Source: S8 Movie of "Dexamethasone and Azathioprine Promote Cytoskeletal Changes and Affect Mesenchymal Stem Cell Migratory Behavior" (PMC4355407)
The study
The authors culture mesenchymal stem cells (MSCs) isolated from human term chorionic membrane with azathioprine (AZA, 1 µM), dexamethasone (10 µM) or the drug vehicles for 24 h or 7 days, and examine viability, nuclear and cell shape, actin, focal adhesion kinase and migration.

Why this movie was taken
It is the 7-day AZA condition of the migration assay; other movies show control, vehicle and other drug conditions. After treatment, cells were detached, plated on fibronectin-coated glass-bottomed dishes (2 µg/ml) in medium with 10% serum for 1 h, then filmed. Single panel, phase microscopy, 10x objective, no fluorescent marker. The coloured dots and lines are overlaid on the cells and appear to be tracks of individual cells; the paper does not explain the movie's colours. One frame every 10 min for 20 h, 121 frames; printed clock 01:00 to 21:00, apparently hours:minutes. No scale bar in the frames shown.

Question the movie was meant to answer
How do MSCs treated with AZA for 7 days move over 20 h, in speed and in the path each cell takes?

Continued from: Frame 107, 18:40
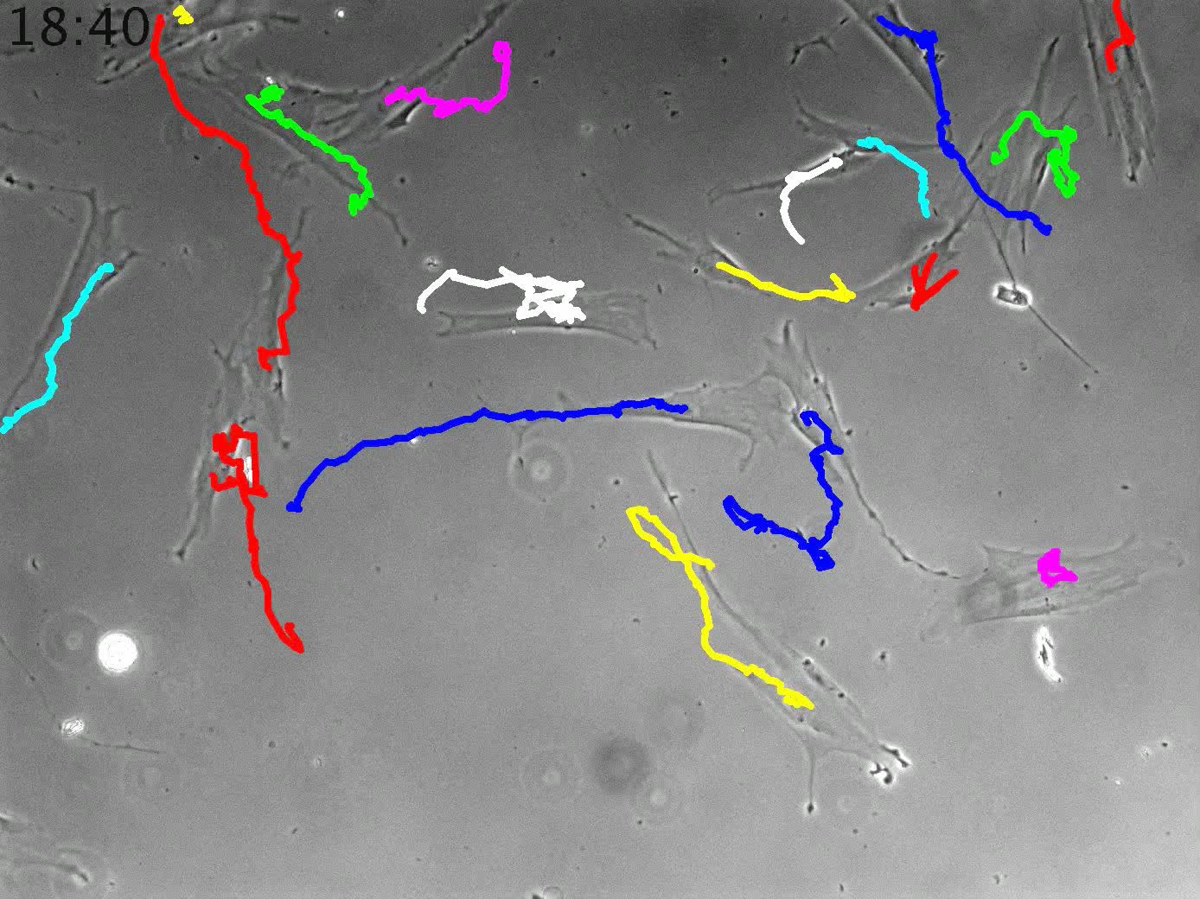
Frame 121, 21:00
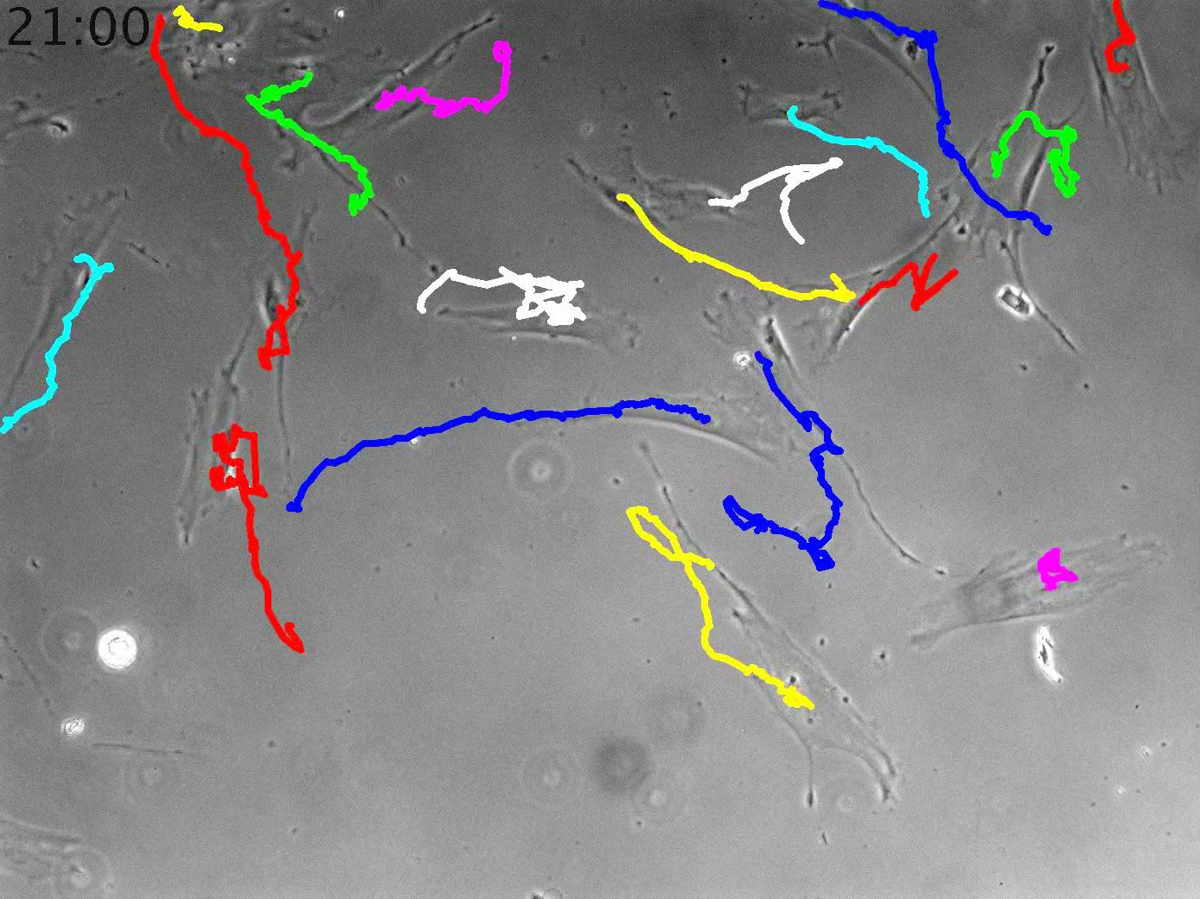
The daughters now separate and disperse, so the approach of the upper two was temporary. After they met, one reversed, clearly so by 19:30, while the other kept its direction, shedding its long processes and shortening by 20:40; this fits contact inhibition in only one of them. The reversing cell has now run up against the outward-facing lower daughter, which migrated on after a pause at about 19:10–19:50. Its former partner, which I described as staying put, has crept the same way.

The late spreader, ahead of the clear traveller, pulled free mainly between 20:10 and 20:40: its body moved toward a fan-shaped front it already had, its long tail still attached. Contractility probably overcame body adhesions. The traveller's lamella extended into the space, but its body barely followed. The broad central cell's front lost its knob, yet the body stayed stalled. At the left, the descending cell doubled back after about 19:30, leaving a long, thin process beside the red-tracked cell.

Over 20 h, AZA-treated cells ranged from long, persistent paths to the right-hand ribbed cell's near-immobility; any drug effect on speed or directionality needs comparison with the controls.

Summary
These MSCs probably move by Rac-driven protrusion on integrin adhesions while actomyosin pulls the body forward and frees the rear. At 01:00 most cells had already spread on fibronectin; by 01:30 a late spreader had resolved an even skirt into opposing arms. From about 02:30 competing protrusions gave way to fronts, and bodies advanced where one front won or the rear let go. That polarity was labile: the early steady crawler travelled straight until about 03:20, stalled by 04:20, then shuttled over the same ground to 21:00. Another cell became a long-range traveller from about 03:40, though it stood still at 10:00–11:10 and 13:20–14:30. The broad central cell turned back at about 06:00, just before its tip met a neighbour, and made its opposite end the front by 10:20. Sudden recoil at 03:10 and 10:20 suggests adhesions failing under tension. Two cells rounded by 11:40, were two-lobed by 11:50 and had separated by 14:30, when four daughters migrated. They met, then some reversed and dispersed by 21:00.

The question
Partly. After 7 days of AZA, cells still polarise and migrate, but unevenly. At 21:00 the clear traveller has a smooth, gently curving path with net displacement of about 35% of the field's width. The descending cell at the left also travels far, before slowing and doubling back. The early crawler's tangled path and the small spiky cell's looped end give little late progress, and the right-hand ribbed cell hardly leaves its origin. Frames 03:20, 06:50 and 12:50 show bursts, pauses and reversals. One untreated and one AZA-vehicle field of the same size show a similar mixture, their longest net displacements being about 30% and 40% of the width, so no gross loss of range is visible here. In those fields, and with AZA for 24 h, most cells at 01:00 are still rounded or disc-like, whereas here most already have arms; spreading may differ, but so may plating. One field each, with no scale bar and tracks that start late or end early, cannot settle a modest effect on speed or directionality.

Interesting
1. Two neighbouring cells divided almost together (11:30–14:30) despite prolonged antimetabolite exposure. AZA at this dose may spare cycling, or these cells may have escaped it. Division is fairly certain; synchrony may be chance. Test: EdU labelling, division counts against vehicle, and thioguanine nucleotide measurement.

2. Contact had different outcomes: the crawler's tip collapsed after touching the central cell at 06:10, one daughter reversed by 19:30 while its partner continued, two daughters joined at the tips drew closer, and the traveller kept protruding against neighbours. In neural crest cells contact inhibition needs Src–FAK disassembly of adhesions near the contact [PMC5988567]; existing polarity or adhesion strength might set the response here. The differences are clear, the cause uncertain because cells also reverse without contact. Test: head-on collisions on fibronectin lines with Rac, RhoA and FAK reporters, with and without AZA.

3. Cells left thin, often beaded strands, and processes regrew along two of them: the red-tracked cell's along its own old tail by 13:00, and one at the lower left by about 12:10. Strands may be retraction fibres that guide return; beads could be migrasomes, which form on such fibres [PMC9950420]. Strands and regrowth along them are clear, guidance and bead identity speculative. Test: membrane dye, tetraspanin-4 and integrin imaging, and laser removal of strands.

